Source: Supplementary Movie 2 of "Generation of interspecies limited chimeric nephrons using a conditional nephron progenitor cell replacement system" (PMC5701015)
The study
The authors work on the metanephros (embryonic kidney) of mouse embryos. They place donor nephron progenitor cells in a host kidney whose own Six2-positive progenitors can be killed with diphtheria toxin, and test what the donor cells do.

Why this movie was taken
It documents the injection method. Six2-iDTR mouse embryos (E13.5; Six2-GFPCre crossed with Cre-inducible diphtheria toxin receptor) are viewed under a stereomicroscope. Donor cells come from dissociated E13.5 kidneys of CAG-DsRed mice. The target is the nephrogenic zone, the layer under the renal capsule; cells are delivered through a glass needle by mouth pipetting or an injector device. Green: GFP from the Six2 promoter, marking host nephron progenitors. Red/orange: DsRed donor cells. Single view, edited from different shots: the first frame is a whole embryo in white light, the last is fluorescence. No clock or scale bar is seen in the two frames checked; frame interval not stated. Whether toxin was included in this injection is not stated for the movie.

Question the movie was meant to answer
How is the injection carried out, and where are the donor cells relative to the host's green cells?

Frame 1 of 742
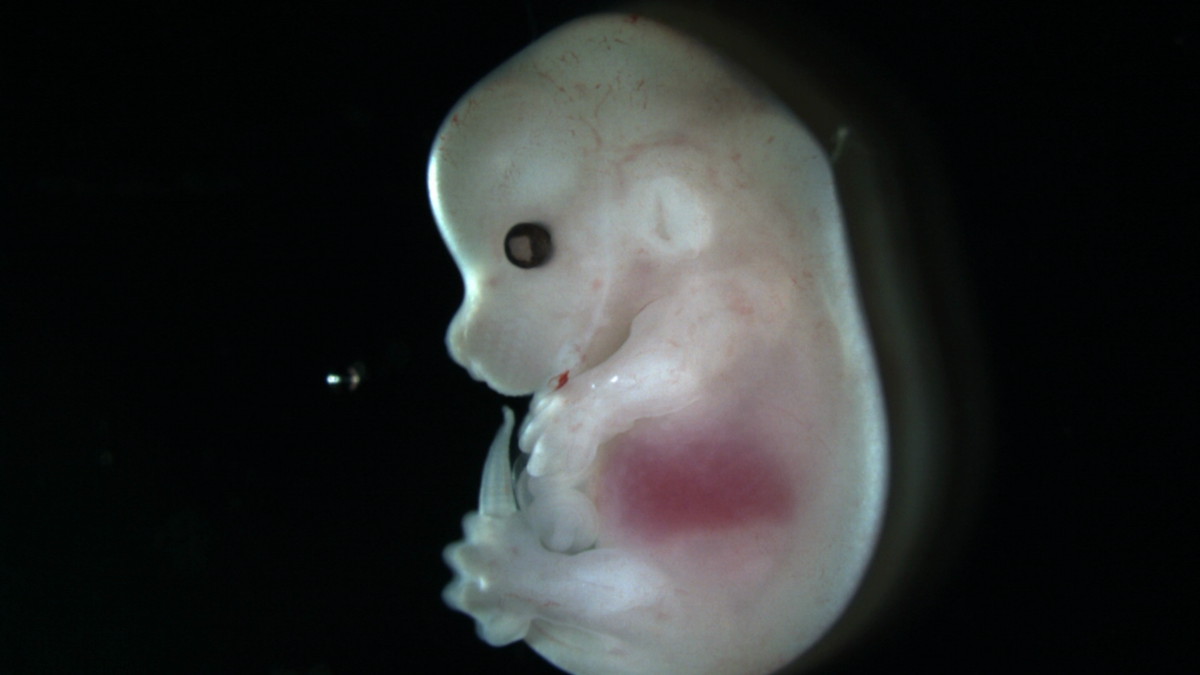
The host is a mouse embryo whose kidneys, hidden here against the dorsal body wall behind the gut and liver, are still being built. From other work, Six2-positive progenitors cap each ureteric bud tip beneath the renal capsule. They secrete GDNF, which drives the bud to branch, and the bud returns Wnt9b, which supports progenitor renewal and also prompts some cells to become epithelial and form nephrons. Six2 holds the rest undifferentiated, so the niche keeps supplying nephrons until around birth.

In this host, Six2-driven GFPCre marks those progenitors and switches on a diphtheria toxin receptor, making cells of a normally toxin-resistant species killable. The study asks whether donor progenitors can occupy that niche; this movie can show only whether DsRed donor cells are delivered to it.

The embryo is externally intact, with no needle in view. Its anatomy fits E13.5: pigmented eye, small ear pinna, digits emerging from the paddles, and what is probably midgut still herniated at the umbilicus. The liver, then the main blood-forming organ, shows dark red through the thin flank. White light reveals neither GFP nor DsRed, so the progenitors' state cannot yet be judged.

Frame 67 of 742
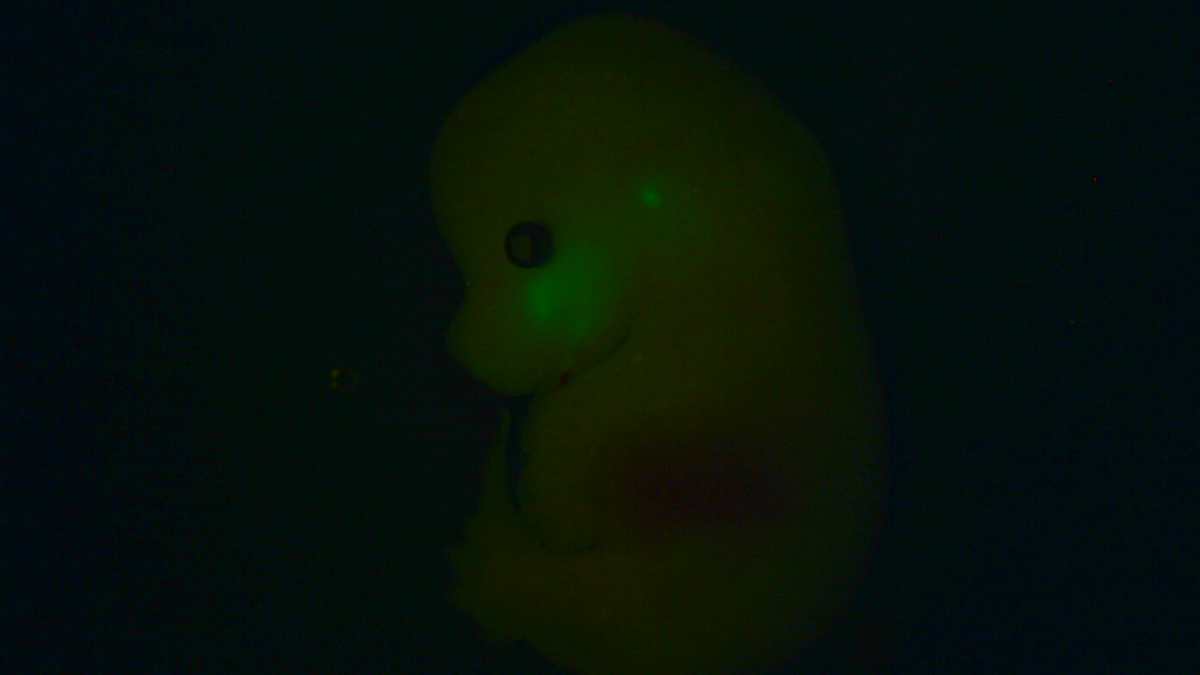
The embryo is already running the Six2-driven GFPCre transgene. Under fluorescence, GFP stands out in the cheek and upper jaw behind and below the eye, with a small spot at the front of the ear. Six2 is not kidney-specific: in other work it is also expressed in craniofacial mesenchyme, so the cheek cells are probably neural-crest-derived mesenchyme that forms facial skeleton and connective tissue. The signal emerges as the lighting changes and later dims with the whole picture, so neither change reflects promoter activity.

The facial glow can therefore identify a transgene carrier before dissection, but not the receptor allele. If that allele is present, Cre should make these facial cells toxin-sensitive too, one reason to treat an isolated kidney.

No distinct kidney signal reaches the flank, probably because the progenitors lie deep; the liver stays dark as its haemoglobin absorbs light. The weak body-wide glow is probably autofluorescence, and no donor cells or needle are visible.

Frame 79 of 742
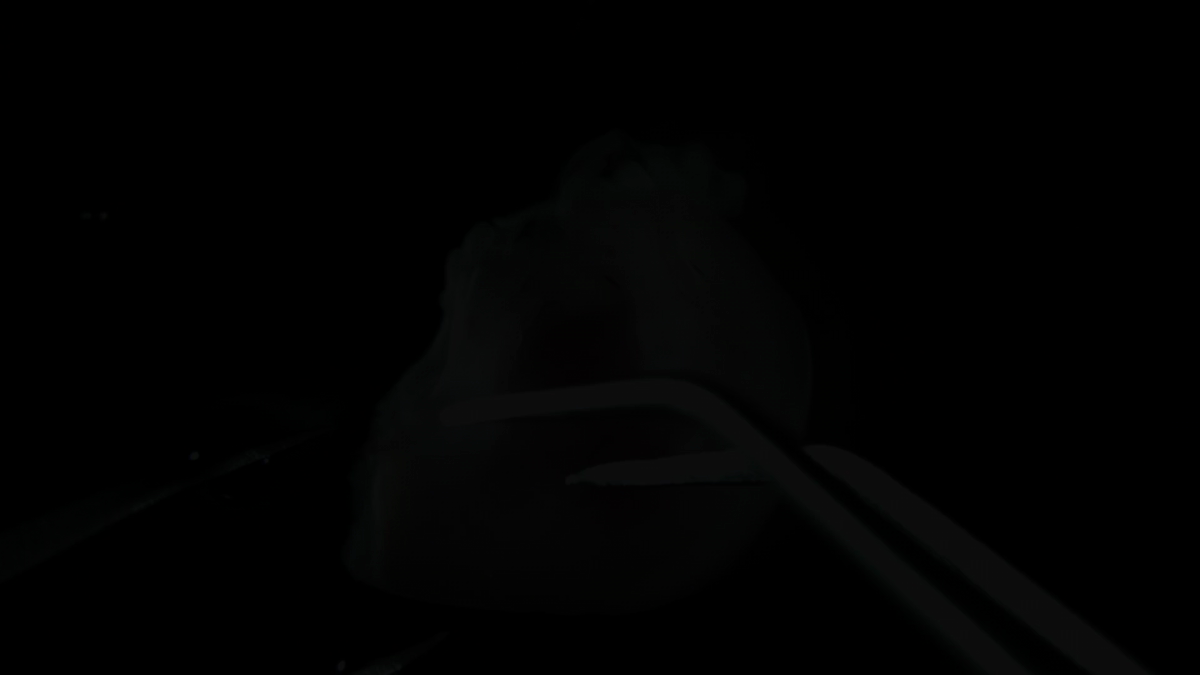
The host is no longer an intact embryo: its head has been removed, leaving a trunk with a raw, flat cut face at the neck end. The smooth outer curve is the back, and the scalloped margins opposite it are the digits of the fore- and hindlimb paddles, so the trunk lies on its side. Bent forceps rest across the flank, and another pair reaches the cut neck end. The decapitation happened between shots, so the cut itself is not shown.

The deep red patch between the limbs is most likely liver, seen through a flank that still looks closed. The kidneys should lie tailward and dorsal to it, on either side of the aorta, but they are hidden. Removing the head ends normal circulation, yet in other work E13.5 metanephroi keep branching and forming nephrons in culture, because bud and progenitors signal locally and small tissue can be fed by diffusion.

The lost facial GFP reflects the missing head and new lighting, not Six2 shutdown. No DsRed donor cells are visible.

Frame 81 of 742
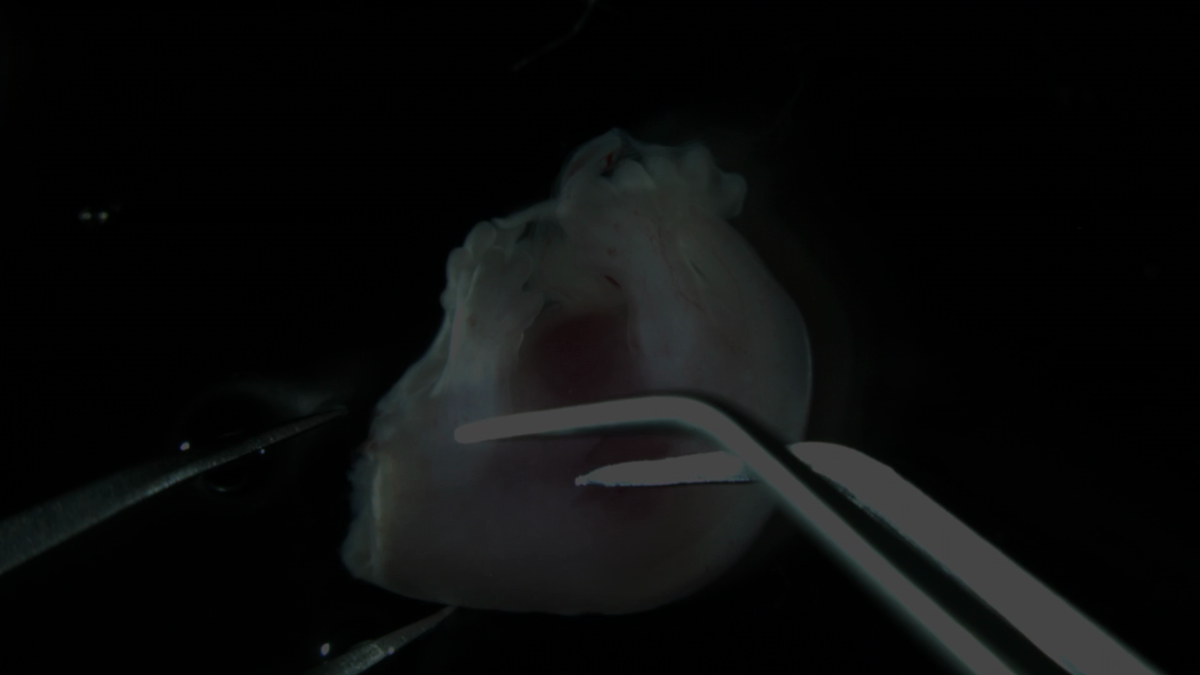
The trunk has not changed over these two frames. The shot is fading in, so the brighter tissue is not a biological response, and neither the body wall nor the instruments have visibly moved.

The added light shows where blood remains. Fine red threads in the pale hindlimb and flank are probably small vessels still holding red cells. Short red streaks beside and beyond the hindlimb base lie near where the umbilical cord joins the belly, so they are probably blood in umbilical vessels. The deep red tissue has a soft, rounded outline between fore- and hindlimb, as expected for liver seen through intact flank, and another dark red area beyond the forceps is probably the same organ.

The kidneys would lie toward the tail and dorsal to the liver and still have to be exposed. This white-light view cannot show whether progenitors express GFP, and no DsRed donor cells are visible.

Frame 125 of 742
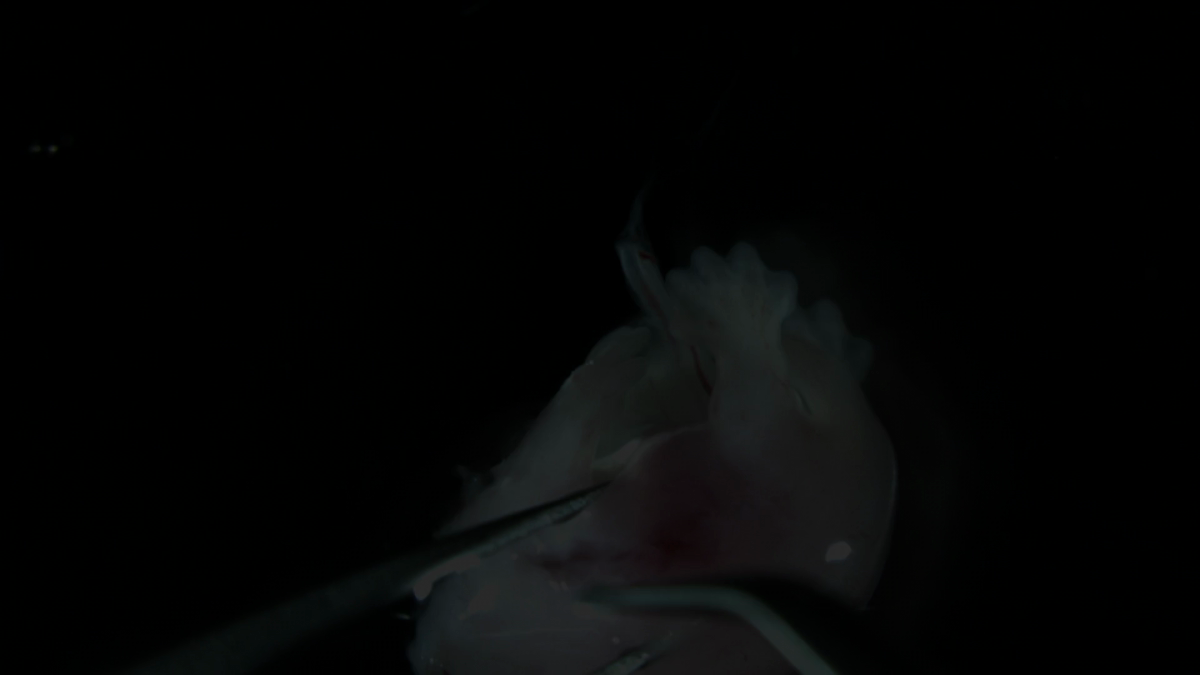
The host's trunk is now being cut across, probably just behind the forelimb, to separate off the hind part that holds the kidneys. The instruments close into the flank along the front margin of the liver, the pale body wall parts there, and the forelimb side shifts away from the abdomen. Before that, forceps only pressed and turned the tissue, and a small dark red patch beside them suggests blood leaking from crushed vessels.

Turning the trunk brings the umbilical cord into clear view between the limbs, with a thread of blood running along it to the belly. The liver still shows through the flank.

By E13.5 the metanephroi lie dorsally, roughly between liver and hindlimb, so a cut here should spare them. They are still hidden, with no donor cells visible, and the final darkening is a shot transition.

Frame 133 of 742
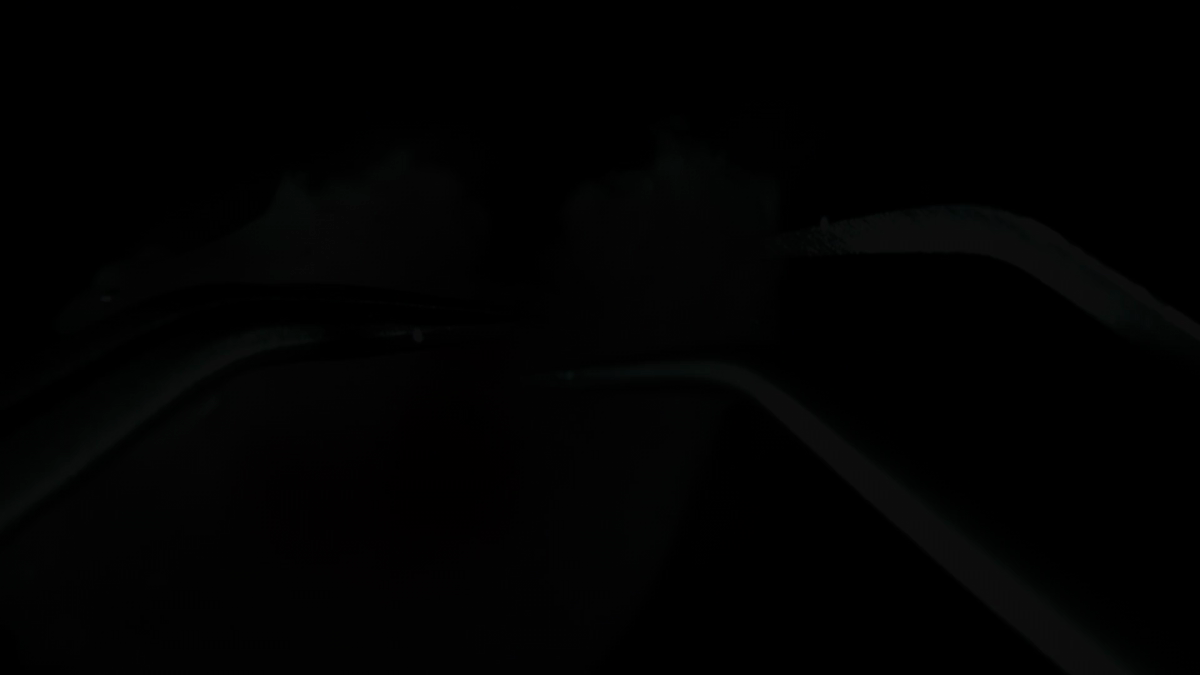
The host tissue shows no clear biological change here. A new shot is fading in, and the trunk has been repositioned between shots. The dark red tissue, still probably haemoglobin-rich liver, remains within a pale body wall, so the piece being dissected has kept its liver. I cannot tell whether the cut behind the forelimb was finished between shots.

Two pale lobes with ragged tops and a gap between them rise above the liver. Their torn-looking rims, without clear digits, suggest body wall at the cut front end of the trunk, though a limb cannot be excluded in this dim view. One pair of forceps reaches into the gap while a second pair straddles the neighbouring lobe, as would suit spreading the two walls, but no tearing is visible yet.

The metanephroi, expected dorsally and tailward of the liver, remain hidden. The tint on the lobe edges appears on the metal too, so it does not report Six2-driven GFP. No DsRed donor cells are visible.

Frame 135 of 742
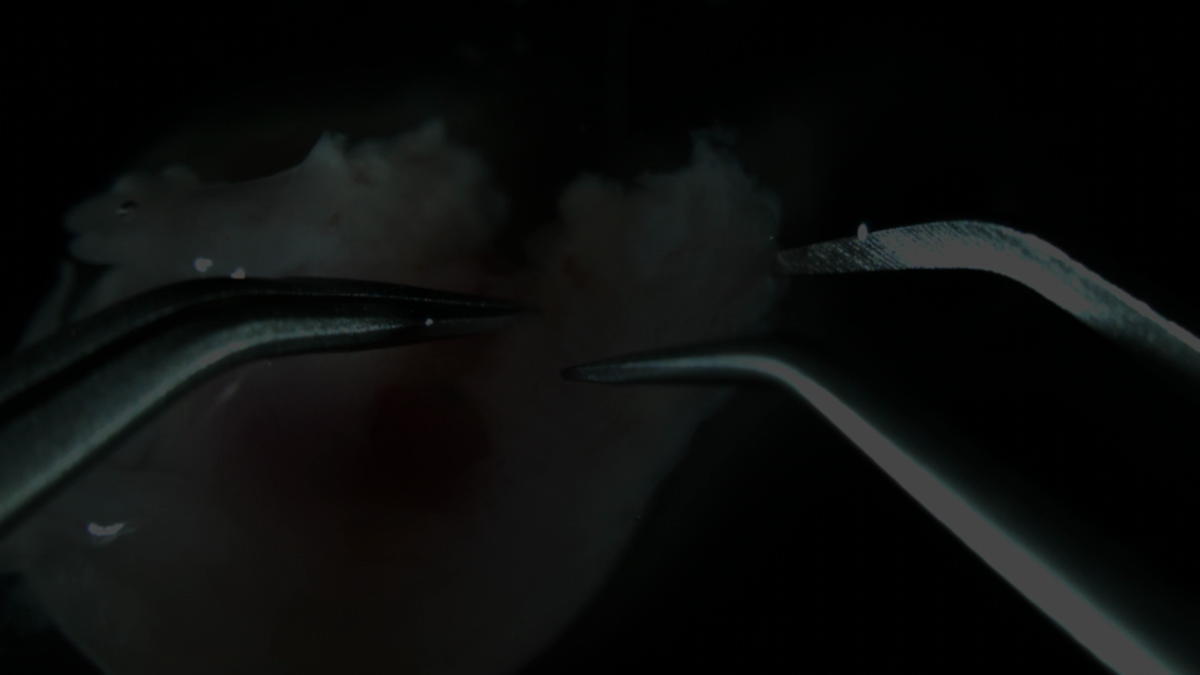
The host trunk itself has not changed over these two frames. The shot is still fading in, and neither the tissue nor the forceps have visibly moved, so the brighter tissue is not a biological response.

The added light strengthens the body-wall reading. The upper margins of the two lobes are frayed, with a pointed tag on one, as expected for torn or cut tissue. Only the far end of one lobe carries smooth, rounded bumps that could be digits of a hindlimb. A faint reddish tinge at the base of the gap between the lobes is probably blood in or from small vessels.

The liver already looks two-toned: a duller, purplish part seems veiled by overlying wall, while a darker, rounded part beside it is covered more thinly or already bared. The kidneys are not exposed, and neither progenitor GFP nor DsRed donor cells can be seen.

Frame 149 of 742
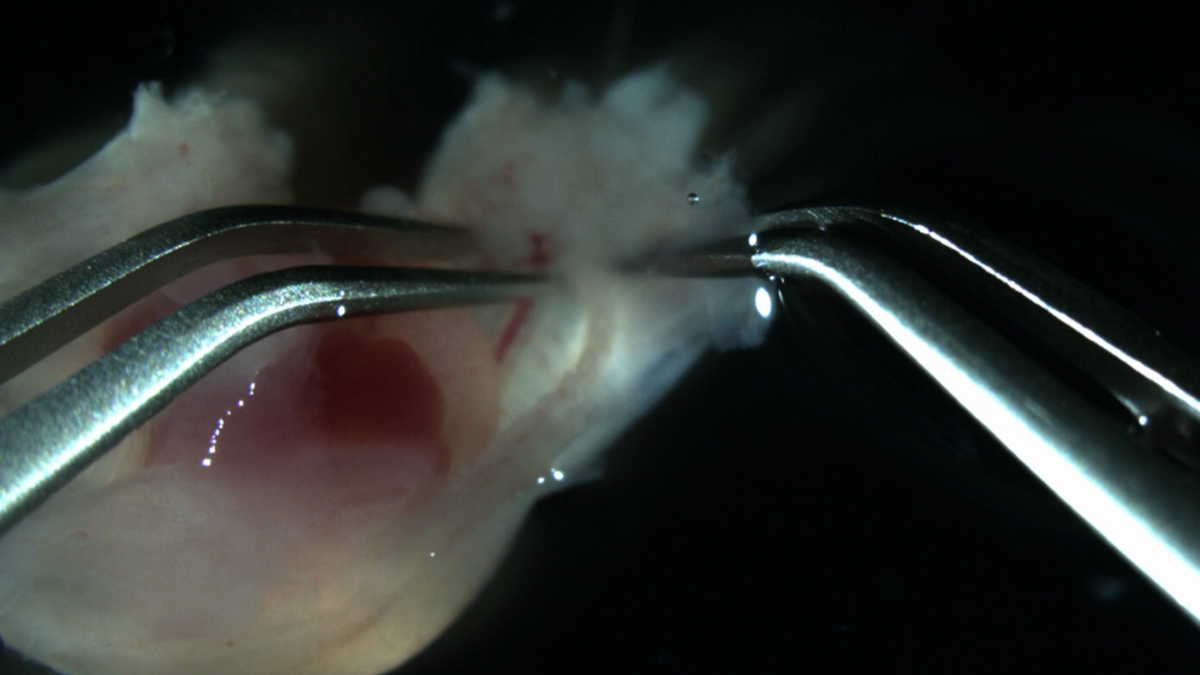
The host's body wall is being drawn apart between two pairs of forceps that have closed on the tissue at the base of the nearer lobe. As they grip, the gap between the lobes widens and pink tissue comes into view within it, while the pinched tissue narrows but has not visibly torn through. A forked red vessel at this base shows clearly at first, then collapses to a dark spot beside the tips, probably because its blood is being squeezed along or trapped.

Brighter light shows this lobe as fan-shaped with an irregular, fringed rim. The rim lacks the even scallops of digits, so the lobe is probably the cut front of the trunk wall. The liver now shows a sharp, straight border between vivid red and duller, purplish parts, which suggests that a cut edge of body wall ends there and the vivid part is exposed or covered only by thin membrane. A pale curved band beside the grip could be gut or skeletal tissue. No kidney is identifiable.

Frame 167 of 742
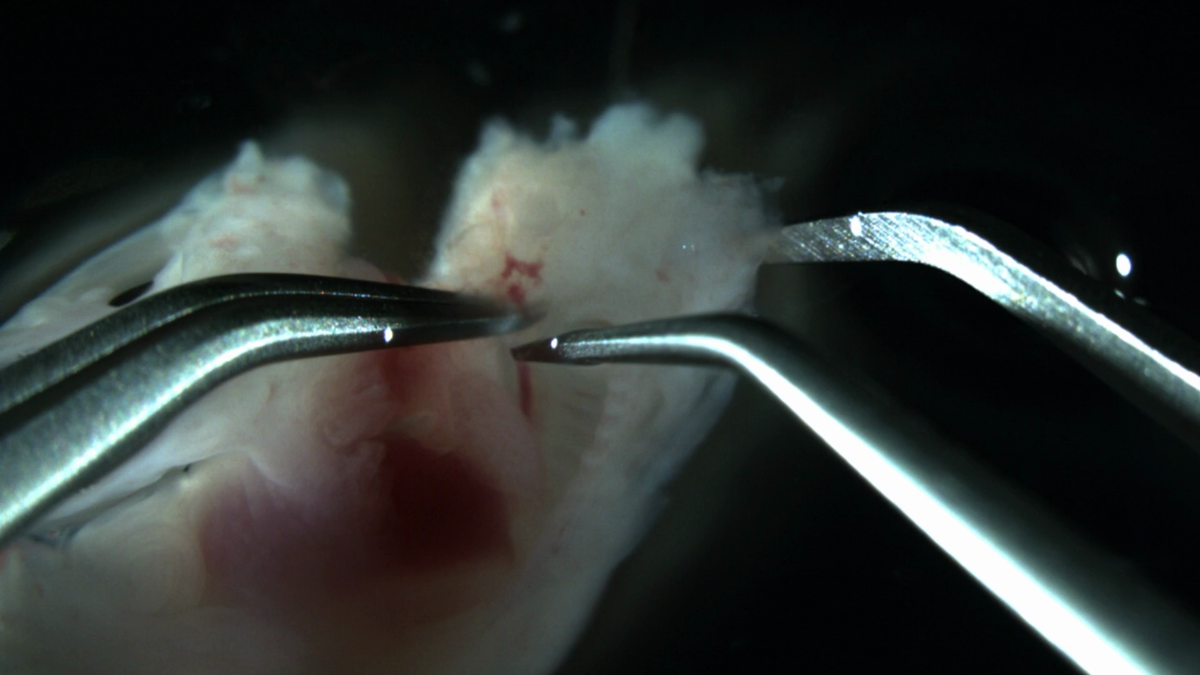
The host's body wall yields to the pull, and deeper trunk tissue comes into view. The pinched tissue is first drawn into a tight, pale strand; then the tension drops and a broader surface with regular, fine cross-bars lies in its place. An overlying layer of skin or wall was probably peeled or torn aside, though the break itself is not clear. The repeating bars favour skeletal tissue over gut for the pale band I noted earlier: probably ribs or vertebral segments, which at E13.5 are soft cartilage and condensing mesenchyme that tears easily.

The branched vessel at the lobe's base shows red again as the grip eases, consistent with blood returning passively; it does not show restored circulation. Folded, translucent tissue now borders the liver, perhaps a loosened wall edge or membrane. If the bars are ribs, the kidneys lie tailward of them, against the dorsal wall, still hidden. The right forceps now straddle the lobe, ready to grip again.

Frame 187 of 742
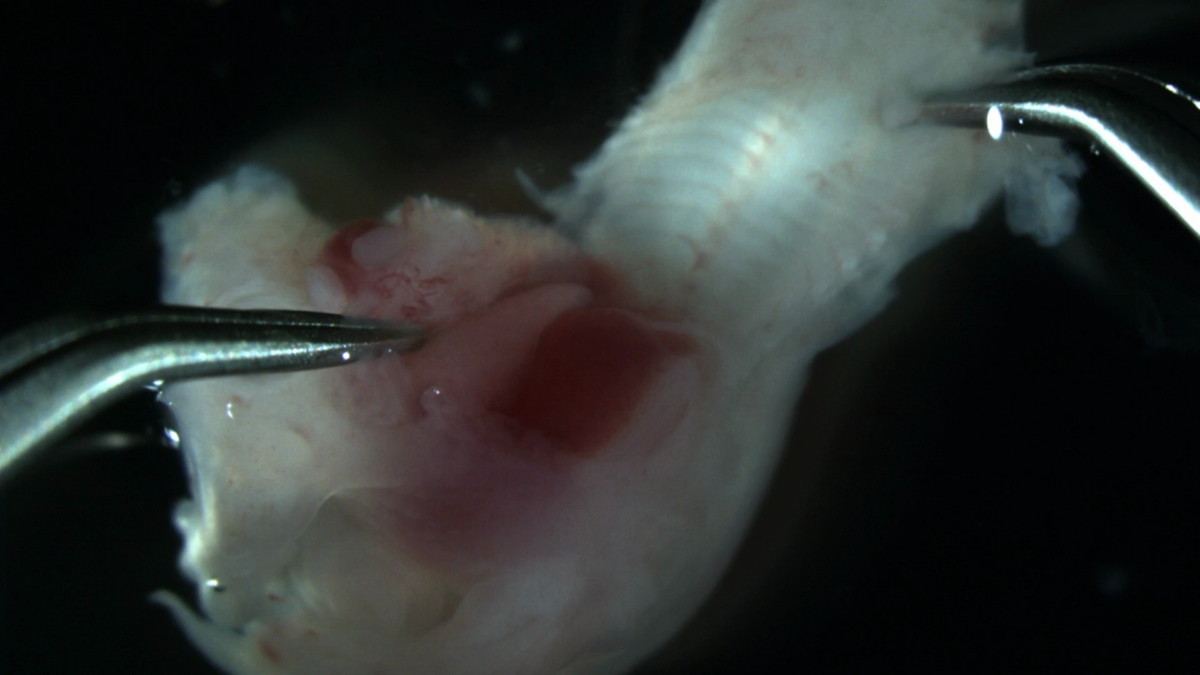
The host's thoracic wall is peeling away from the organs beneath it. One pair of forceps holds the visceral side while the other draws the wall off; it first stretches, then swings outward quickly but stays continuous with the back farther tailward. Its exposed inner surface carries evenly spaced, curved bars beginning beside a row of small blood spots. This strongly supports ribs, segmented cartilage precursors patterned by the somites, with segmental vessels along the spine, so the fan-shaped lobe was the cut front of this dorsal wall.

The forked vessel stays beside the visceral forceps as the wall leaves, so it probably supplies inner tissue. Next to it, blood-filled and pale rounded structures emerge, possibly heart or lung remnants, and the liver is now more openly exposed. Embryonic connective tissue is still loose and poor in collagen, so layers separate with little force.

The kidneys should lie tailward against the dorsal wall, still hidden under liver and gut. No donor cells are visible.

